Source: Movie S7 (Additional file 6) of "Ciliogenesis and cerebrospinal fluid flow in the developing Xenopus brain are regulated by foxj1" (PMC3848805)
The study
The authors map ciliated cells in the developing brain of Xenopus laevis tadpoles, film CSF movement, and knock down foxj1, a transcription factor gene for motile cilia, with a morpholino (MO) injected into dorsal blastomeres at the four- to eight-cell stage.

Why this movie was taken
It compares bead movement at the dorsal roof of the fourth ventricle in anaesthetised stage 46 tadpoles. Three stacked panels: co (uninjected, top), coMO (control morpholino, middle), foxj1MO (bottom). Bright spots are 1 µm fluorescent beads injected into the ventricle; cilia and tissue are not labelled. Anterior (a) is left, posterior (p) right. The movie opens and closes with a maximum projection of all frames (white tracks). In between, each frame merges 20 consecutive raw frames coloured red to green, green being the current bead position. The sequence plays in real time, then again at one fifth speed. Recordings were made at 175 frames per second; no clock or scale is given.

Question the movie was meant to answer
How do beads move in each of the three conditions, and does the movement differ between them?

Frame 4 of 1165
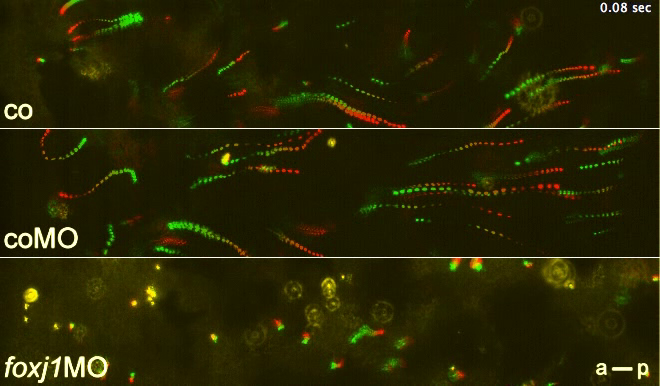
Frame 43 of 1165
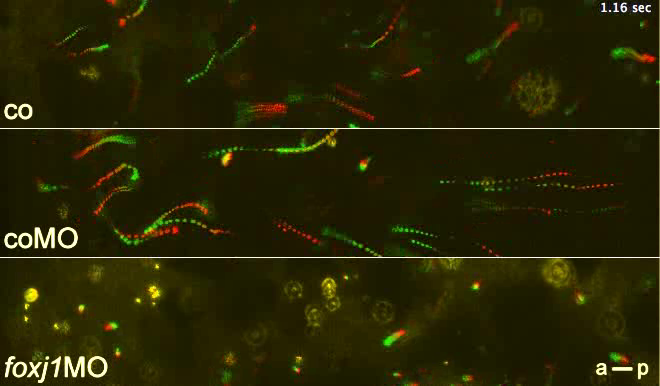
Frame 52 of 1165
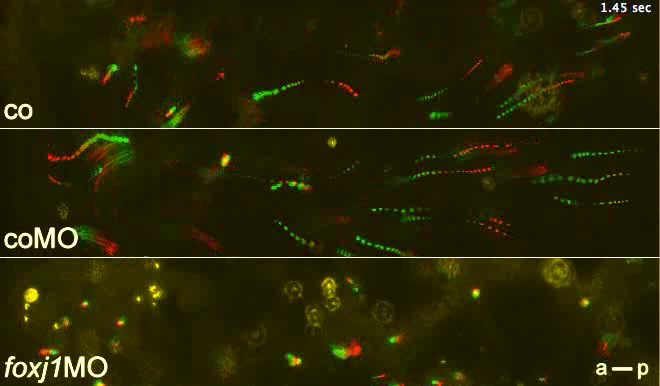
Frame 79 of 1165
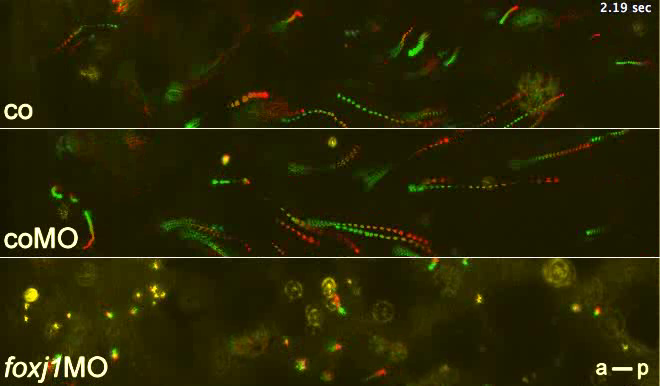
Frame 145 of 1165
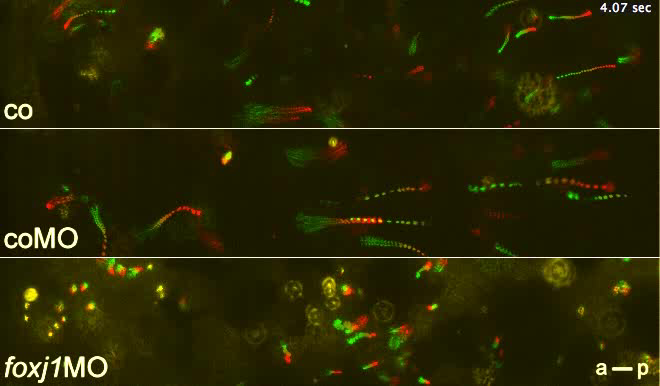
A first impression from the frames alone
Knockdown reduces speed strongly but leaves part of the directional map. Seen: most free mid-roof beads creep anteriorly while many anterior-end beads edge posteriorly or crosswise, as in the controls but with much shorter steps. Directions stay similar over 5.5 s, unlike diffusion. Inference: a few escaped, correctly polarised cilia, slow circulation driven by more distant ciliated regions, or geometry-guided return flow could preserve the map. Incomplete dorsal targeting makes the first plausible. Direction and strength of flow might therefore be separable.

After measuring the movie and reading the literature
Weakened brain flow still runs forwards mid-roof
In one filmed tadpole with the cilia gene foxj1 knocked down, beads at the middle of the hindbrain roof move roughly three to six times more slowly than in controls but still mostly forwards, while at the front they move mainly sideways and at the rear the normal forward direction is lost.

Limits first: there is one morphant film, cilia are not labelled, and the files cannot test whether surviving cilia cause the remaining flow. One part of the first reader's map, posterior motion at the front, is not secure.

The roof of a normal fourth ventricle carries multiciliated cells that drive fluid forwards; near the front the stream turns down and returns along the floor (text; Movie S5).

The morphant is clearly slower. Medians are 224 and 313 px/s in the controls and 85 px/s in the morphant, or 194, 265 and 46 px/s if each streak's own width is subtracted, so 0.17-0.38 of control. Stuck beads barely drift.

Direction survives in the mid-roof. It is forwards in 21 of 21 time blocks, as in controls (20 of 21 and 21 of 21), and in 168 of 271 well-displaced tracks against 36 backwards. At the front, streaks lean backwards in 19 of 21 blocks, but tracks are mainly crosswise: 59 of 110, with 31 forwards and 20 backwards. So crosswise motion is supported and backward motion is not. At the rear the morphant is forwards in only 10 of 21 blocks, against 21 of 21 and 19 of 19. A detailed map is not preserved: within the mid-roof, agreement is no better than shuffling.

The likeliest cause in the mid-roof is a few escaped ciliated cells. Speed falls from 98 to 26 px/s, and forward streaks from 97 of 98 to 29 of 78, with distance from one patch, even with the front left out; controls keep direction at the farthest distances (113 of 113 and 10 of 11). I chose that patch after seeing the data. Against a purely local cause, the slowest third of mid-roof streaks is still 66% forwards, so weak distant circulation may add. Surviving tufts are seen in the paper's SEM of another specimen; their presence, polarity and escape here are inferred.

The paper already reports the core. It marks this patch, says beads there are still propelled in a directed manner, ties such patches to remaining multiciliated cells and plots lower speed in 15 morphants. It gives no direction by region; Figures S3 and S4 add none.

A caution: regions without moving beads are also dark, and only 1 of 51 stuck beads lies in the darkest 40%. Pigment may hide some beads, though haze may itself come from beads.

Verdict: slowing and mid-roof direction confirmed, front partly, rear contrary; ordinary and mostly published.

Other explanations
1. Weak circulation driven by distant cilia, or geometry-guided return flow: 0.2 as main cause in the mid-roof; for the front, cannot be separated from local cilia. For: slowest third still 66% anterior; S5 controls turn down at the front into a ventral return. Against: decay of speed and order around the patch, absent in controls at the same distances.
2. Heartbeat or body motion: <0.05. No dominant frequency in patch velocity (largest peak 9% of power at 0.74 Hz); direction kept in every 0.7 s window. 5.5 s is short for slow rhythms.
3. Stage drift: <0.01 (51 static spots).
4. Diffusion or trapped jitter alone: <0.02 in the mid-roof; likely for many beads elsewhere (MSD exponent 1.27).
5. Pigment hiding beads, making flow look patchier: 0.3 as a contribution. Moving-bead detections 75 per 1000 px in the darkest fifth of haze versus 965 in the brightest; 1 of 51 static spots in the darkest 40%. Not decisive: haze may come from beads themselves.

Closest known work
Nearest: PMC3848805 (opened, the source): same recording, directed patch and escaped-cell explanation. Left as new: only the regional direction counts for one morphant.
PMC7731788 (passages opened): Xenopus stage 46 flow map; c21orf59 morphants lose circulation when motile cilia are paralysed; heart not needed. Differs: no partial-loss regional direction map in the passages read.
PMC7616087 (passages opened): sparse ciliated skin cells in Xenopus act as local forces, with distant cells adding flow. Same physics, other tissue, no knockdown.
PMC7790191 (passages opened): mouse ependymal cilia align to flow, more easily at low density; culture.
PMC11870595 (passages opened): local clusters with own microflow directions in the mouse ventricle; no foxj1 loss.

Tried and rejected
Posterior motion at the front as a kept feature: rejected as established, since long tracks show 20 posterior versus 31 anterior of 110. Fine-scale map match: coMO/fox no better than the best shifted map, mid-roof no better than shuffling. Fixed 4 px bead size: replaced by a range because width is about 8 px, which nearly halves morphant speed. Ensemble PIV speeds in controls: biased toward zero. Long-track speeds: biased to slow beads. First distance test, which included the front zone: replaced by one without it. Heartbeat frequency: no clear peak.

